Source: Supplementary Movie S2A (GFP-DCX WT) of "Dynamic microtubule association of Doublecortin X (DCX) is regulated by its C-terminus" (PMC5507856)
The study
The authors use fluorescence recovery after photobleaching (FRAP) in living cells to study how the microtubule-associated protein Doublecortin X (DCX) associates with microtubules. They compare full-length DCX with a version lacking its C-terminus, with and without drugs that alter microtubules.

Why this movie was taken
It is the condition without drug, shown alongside separate movies of nocodazole- and taxol-treated cells. COS-1 cells, which have no endogenous DCX, transiently express GFP-tagged full-length (wild-type) human DCX. Green is GFP-DCX; there is a single channel and a single panel. Imaging is confocal (63x objective, 37 °C). By the methods, ten prebleach images were taken, a small region containing microtubule structures was bleached for 1 s at full laser power, and recovery was recorded every 3 s for 60 s. The movie has 60 frames, some repeated, so the real time per movie frame is unsure. No clock, scale bar or bleach-region outline is visible in the first and last frames.

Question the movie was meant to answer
What happens to GFP-DCX fluorescence in the bleached region over time, and to what extent?

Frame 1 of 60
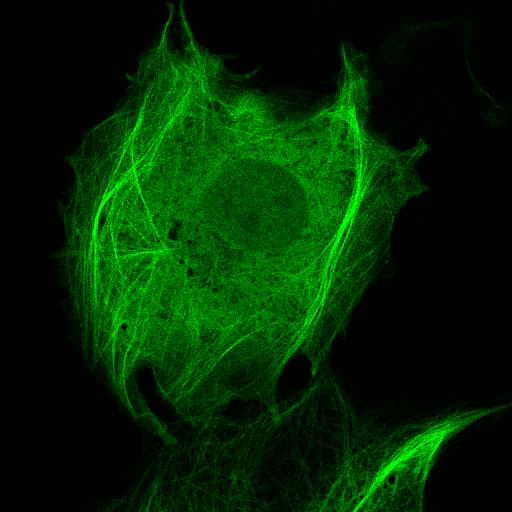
These COS-1 cells normally make no doublecortin, so the GFP signal reports only the introduced human DCX, which is distributed between microtubules and the surrounding cytosol. From other work, a doublecortin domain of DCX sits in the groove between protofilaments, where four tubulin dimers meet, and DCX needs both of its doublecortin domains to stabilise the lattice (PMC7726794, PMC9122500). In the central cell, GFP-DCX marks fine single filaments or small groups of them, and also thick, curved cables that sweep along both flanks and into the pointed protrusions. The cables are probably microtubule bundles promoted by overexpressed DCX; however, one study of purified wild-type DCX saw no bundling (PMC9122500), so other cell factors may take part. A cytoplasmic haze between the filaments suggests a sizeable unbound pool, though out-of-focus microtubules may add to it. The nucleus is dimmer, as expected for a largely cytoplasmic protein, and small dark spots in the cytoplasm are probably vesicles or vacuoles that exclude it. The neighbouring cell below shows a fainter filament network, and a bright bundle runs beside it, so DCX levels and bundling vary across the field.

Bleaching will destroy GFP locally without removing DCX. Any return of signal along the microtubules would then mean bleached molecules are exchanging with fluorescent ones; a lasting gap would mean stable binding. No bleached gap is evident yet, consistent with the prebleach, drug-free state.

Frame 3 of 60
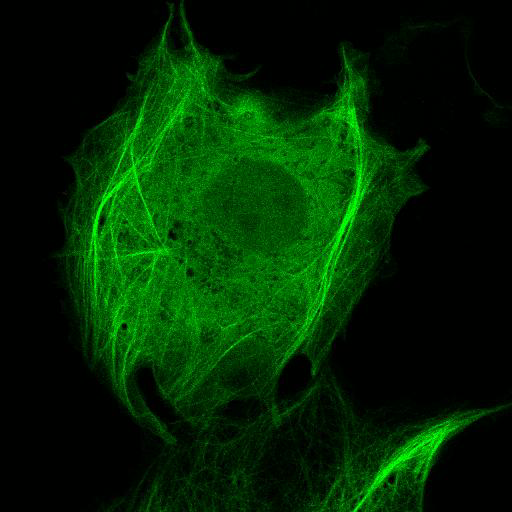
The DCX-decorated network is at steady state: the thick bundles along both flanks keep their course and brightness, with no bleached gap, so this is still the prebleach baseline. An unchanged pattern doesn't mean the DCX molecules are static, because bound and free GFP-DCX could be exchanging evenly without altering the signal; only bleaching will reveal that turnover.

Finer elements do shift. The dark, probably vesicular spots beside the nucleus change slightly in shape and position, and some thin filaments in the cell interior look different, including ones near the right-hand bundle. Organelle movement and microtubule bending or sliding could explain this, though a small focus change could also bring other filaments into view. Several bundles converge beside the nucleus near those spots, possibly at the microtubule-organising centre, but no centrosome marker is present to confirm it.

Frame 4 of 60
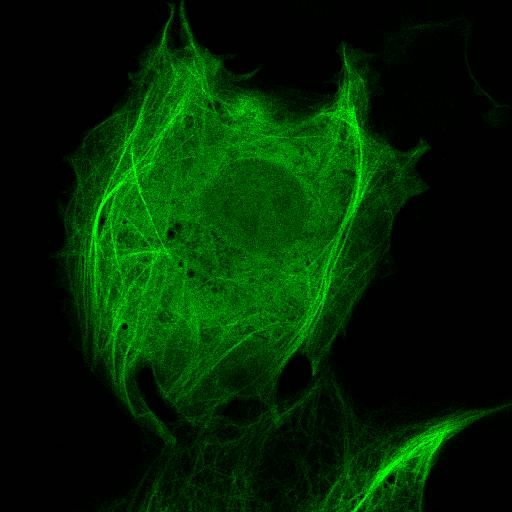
The laser has now bleached GFP-DCX in the middle of the right-hand bundle: beside the nucleus the signal drops in one step to about two thirds of its earlier level, and the cytoplasm next to it dims by about a fifth. The DCX molecules and microtubules are still there, since the strands keep their course; only their GFP is destroyed. The left-flank bundle and the neighbouring cell's bundle lose only about 2%, so this is not a general loss of light.

The bleached zone has no sharp border. Its loss is deepest at the centre and fades gradually over roughly half a nuclear width along the bundle, also reaching into the thin margin outside it. Unbound DCX that diffused during the bleach, carrying dark molecules out and bright ones in, would blur the edges in this way, although the spread of the laser beam contributes. This already suggests a mobile pool beside the lattice-bound one.

The rest of the network changes more than between other successive frames: a filament above the nucleus becomes clearer, and a curved strand that joined the lower part of the right bundle is largely lost from view. A small focus step or a longer pause around the bleach probably explains this, because these places lie away from the deepest loss.

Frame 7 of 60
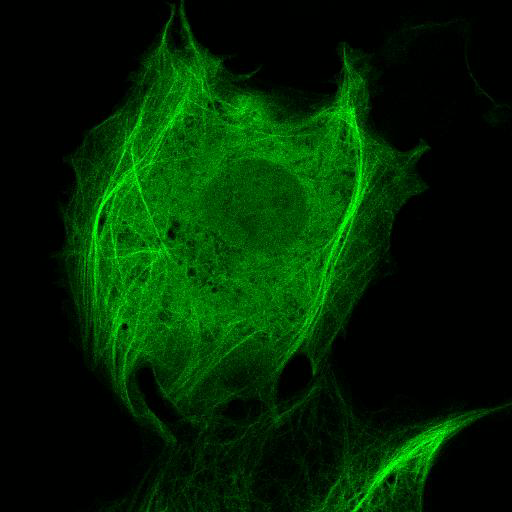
GFP-DCX is returning quickly to the bleached stretch of the right-hand bundle. About half of the lost signal is back one frame after the bleach, and nearly 80% is back now, at about 93% of the prebleach level, so the middle is again among the brightest microtubule structures in this cell. The left-flank bundle and the neighbouring cell's bundle show no matching rise, so this is local recovery.

DCX is therefore exchanging. Bleached molecules leave the lattice and fluorescent ones take their place, while the strands keep their course, so the bundle persists as its bound DCX turns over. The dark zone fills in across its whole length at once and becomes shallower and flatter, with no bright front advancing from its ends. That fits replacement from the surrounding cytosol; some sliding of DCX along the lattice can't be excluded. Growth of new microtubules would be a poor explanation, because existing strands refill together. Part of the early return is the unbound pool mixing back, since it overlies the bundle in the same optical section. The frame interval is uncertain, so a half-time of about one frame can't be turned into seconds with confidence.

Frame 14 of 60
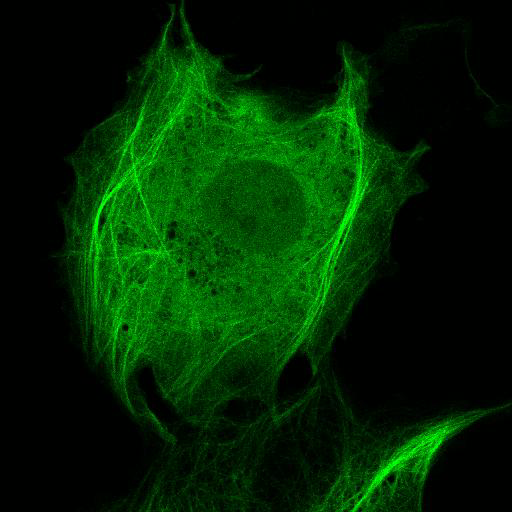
Exchange of GFP-DCX on the bleached stretch of the right-hand bundle is nearly complete: its signal has crept up to about 97% of the prebleach level, after the much faster early rise. Most of the bound DCX there therefore belongs to a fast-exchanging population. The slow remainder could be more tightly held DCX, or bleached molecules dispersing through the cell and being diluted. Incoming and leaving molecules are now close to balance.

The microtubules keep rearranging. A thin DCX-decorated strand becomes clearer where it runs from the cytoplasm below the nucleus into the bundle, and the bundle's lower strands look more separated. The strand could be a microtubule sliding or bending into the focal plane, growing and acquiring DCX, or regaining signal near the bleached area; no growing tip is visible to decide. The filaments converging beside the vesicle-like spots persist, so local remodelling continues within a stable overall network.

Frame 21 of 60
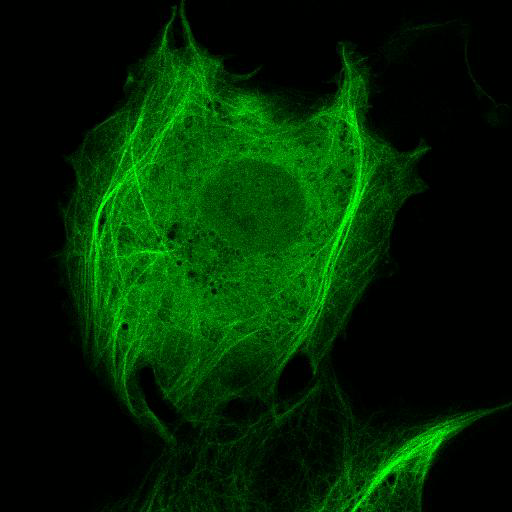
GFP-DCX on the bleached stretch of the right-hand bundle stays near 97–98% of its prebleach level, with no dark remnant beside the nucleus. Binding and release are balanced, and the labelled and bleached molecules are now largely mixed. No large fraction of DCX remained fixed to the lattice over this time, because that would have left a lasting dark stretch.

The finer microtubules keep changing. The thin strand that entered the bundle from below the nucleus gradually fades into the haze, which argues against its having been steadily refilling with DCX. It probably slid or bent out of the focal plane, though depolymerisation is possible; no retreating tip is visible. The vesicle-like spots also rearrange and some lose contrast, consistent with organelle movement or slight focus drift. The large bundles and the converging filaments persist.

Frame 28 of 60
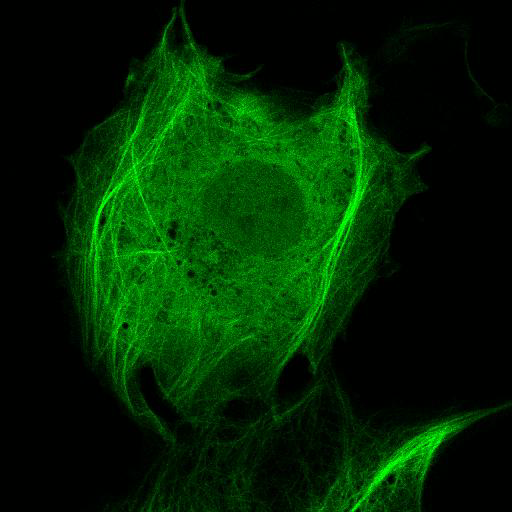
GFP-DCX on the bleached part of the right-hand bundle is now at about 99% of its prebleach level, indistinguishable from full recovery given the few percent by which other bundles vary. Nearly all DCX bound there was therefore replaceable. Binding and release are balanced on the large bundles, so from here a steady signal gives no further information on the exchange rate.

The finer network still remodels around these persistent bundles. At the convergence beside the vesicle-like spots, the branch pointing away from the nucleus and downward fades, while the strand toward the left flank and the long one from above keep their course. Such selective loss suggests that individual microtubules or small groups slide, bend out of focus or depolymerise, rather than that DCX leaves the whole network; no retreating end is visible to decide. The dark spots nearby shift only slightly, as expected of organelles jostling among the filaments.

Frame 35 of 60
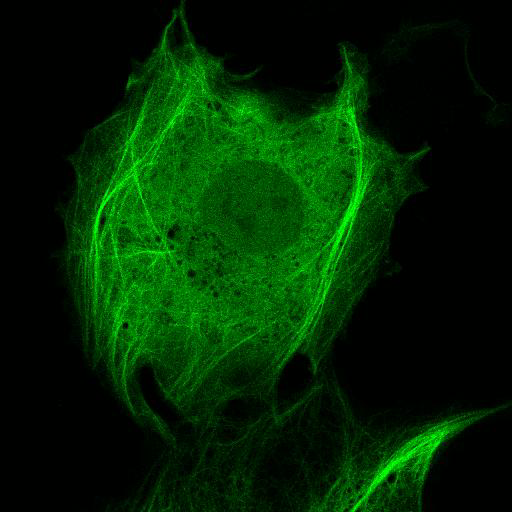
The microtubules keep remodelling while GFP-DCX holds nearly steady on the main bundles, and the once-bleached stretch stays at its prebleach level. At the convergence beside the vesicle-like spots, short branches on the side away from the nucleus become distinct again, giving a small radiating array. The reappearance of branches there weakens my earlier option that the lost branch had depolymerised, and favours filaments shifting in and out of the focal plane. An array like this would suit a microtubule-organising centre, but still needs a centrosome marker.

Below the nucleus, a thin strand joining the right-hand bundle can be followed further into the cytoplasm, and a curved strand near the cell's lower edge looks longer and straighter. Both could be microtubules growing and acquiring DCX, or sliding into view. Darker patches inside the nucleus, probably nucleoli, and several vesicle-like spots are also clearer, so slight focus drift probably contributes. With bleached and fluorescent molecules already mixed, these later changes report filament movement rather than DCX exchange.

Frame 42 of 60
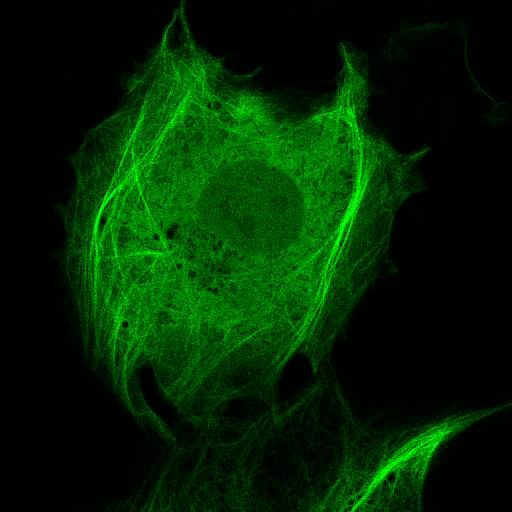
GFP-DCX still holds a near-constant level on the large bundles: the right-hand bundle keeps its course, and the stretch that was bleached beside the nucleus remains at its prebleach brightness. DCX that bound after the bleach is thus maintained at the original occupancy, as expected when binding and release are balanced.

The smaller structures keep moving. At the convergence, the short branches away from the nucleus fade again, while the strands toward the left flank and from above persist. Repeated loss and return suggests these microtubules bend or drift through the focal plane, and fits loss of DCX less well. The vesicle-like spots between there and the nucleus regroup, with some shrinking from view and others becoming distinct, probably organelles moving among the filaments. The small edge projection beside the upper-left protrusion also loses signal. It may be membrane retracting or lifting out of focus, since the microtubules beside it keep their DCX.

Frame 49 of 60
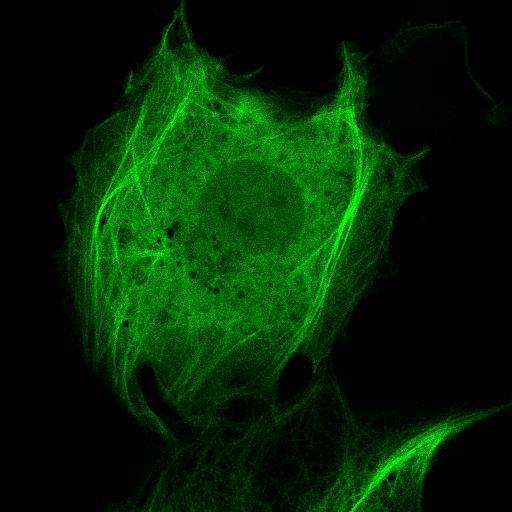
GFP-DCX stays at its prebleach level on the recovered stretch of the right-hand bundle. The left-flank bundle and the neighbouring cell's bundle, neither of them bleached, have slowly lost about a tenth of their signal since the start, while the nucleus has not dimmed. Slight focus drift away from the thin cell margins probably explains that better than a loss of DCX.

Individual microtubules keep shifting. The strand that joins the right-hand bundle below the nucleus gradually becomes sharper and straighter, now standing out up to a definite inner end. A filament also becomes distinct above the nucleus. Both could be microtubules sliding or straightening into the focal plane, or polymerising and acquiring DCX, but no end is seen advancing. At the convergence, the strand from above loses contrast along its lower part beside the vesicle-like spots while its upper part persists, as expected if it bends out of focus, though shortening is possible.

The edge projection beside the upper-left protrusion regains signal as a narrow strip, which makes lasting retraction less likely than I suggested; ruffling or focus fits better.

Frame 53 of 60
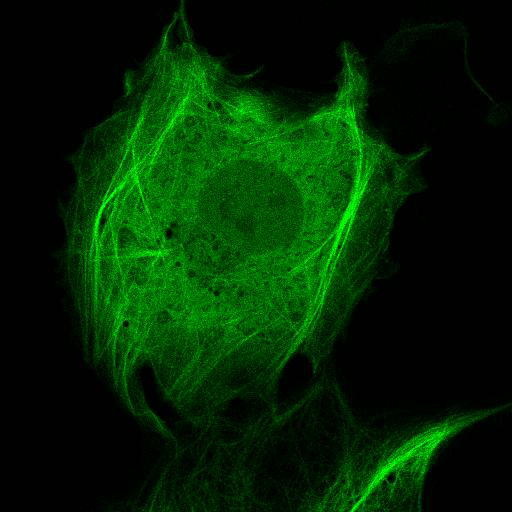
GFP-DCX remains near steady state on the large bundles, and the once-bleached stretch of the right-hand bundle ends close to its prebleach level, with no dark remnant. Within the few percent caused by focus and filament movement, recovery there is complete.

The strand joining the right-hand bundle below the nucleus stays decorated, and its visible inner end hardly moves. Sustained growth is therefore not evident here, and a microtubule that has slid or straightened into focus fits at least as well. Above the nucleus, the filament seen before keeps roughly the same slant, though its contrast varies along its length, so it is a lasting microtubule or small group of them rather than a passing crossing. At the convergence, the short downward branch fades again while the strand toward the left flank persists. Several vesicle-like spots also lose contrast, consistent with organelles moving or leaving focus.

The edge projection beside the upper-left protrusion broadens from a strip into a rounded lobe. This supports a mobile membrane fold or ruffle over lasting retraction, though no membrane marker confirms it.

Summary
DCX binds the microtubule lattice and, in other work, stabilises it. These COS-1 cells lack endogenous DCX. Introduced GFP-DCX marks fine filaments and thick flank bundles, above a haze that probably includes unbound protein.

After three prebleach frames, the middle of the right-hand bundle beside the nucleus was bleached: at frame 4 its signal fell to about two thirds. The loss had graded edges, as expected if unbound DCX diffused during the bleach. Half of it was regained by frame 5, nearly 80% by frame 7 and about 90% by frame 14; the bundle was back at its prebleach level by about frames 28–35 and stayed there to frame 53. The bundle kept its course throughout, so its DCX was replaced while its microtubules persisted. Finer microtubules changed more. Branches beside the vesicle-like spots faded and returned (frames 28–53), and a strand joining the right bundle below the nucleus sharpened by frame 49. Bending, sliding and focus drift fit much of this; growth was not demonstrated. Frames 54–60 repeat frame 53.

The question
The bleached region recovers fast and almost completely. GFP-DCX falls to about 65% at frame 4 and returns to 84%, 91% and 93% in the next three frames, then slowly to 97% by frame 14 and 98–102% from about frame 28. Unbleached bundles in this cell and its neighbour do not rise; they fade by about 10% by frame 49, probably through slight focus drift, so the final extent is known only to within several percent. Nearly all DCX on this bundle is therefore mobile, with little sign of a fixed fraction. The zone fills along its whole length without a front from its ends, which favours exchange with the cytosol, though sliding along the lattice can't be excluded and the overlying free pool contributes to the earliest rise. In the study's separate GFP-tubulin movie, a sharper bleached spot takes about five frames to regain half its loss, against one here. The microtubules themselves thus probably turn over more slowly than the DCX on them, if the frame intervals match. Time in seconds is uncertain: only three of the ten prebleach images are shown, and 50 different frames follow the bleach, more than 60 s at 3 s each would give.

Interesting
1. Two DCX-containing protrusions at the upper left start apart (frame 1). The left one leans over and its tip draws back until it touches the nearly stationary right one at about frame 40, and they remain joined at frame 53. Tension, or adhesion and zippering, could explain this; a role for DCX is a guess. I am fairly sure of the convergence, not the cause. Membrane and actin markers, with GFP-only controls, would test it.

2. The nucleus is dim but not empty, with darker nucleoli-like patches (frames 1 and 53). Some GFP-DCX may enter it, although out-of-focus cytoplasm contributes. Confidence is low to moderate. Z-stacks, nuclear bleaching and export inhibition would help.

3. Filaments repeatedly converge beside the vesicle-like spots, where the strand toward the left flank outlasts the shorter branches. This could be a microtubule-organising centre or a bundle crossing. The convergence is clear; its identity is uncertain. Pericentrin labelling, EB3 comets and volume imaging would distinguish nucleation from crossing and focus changes.

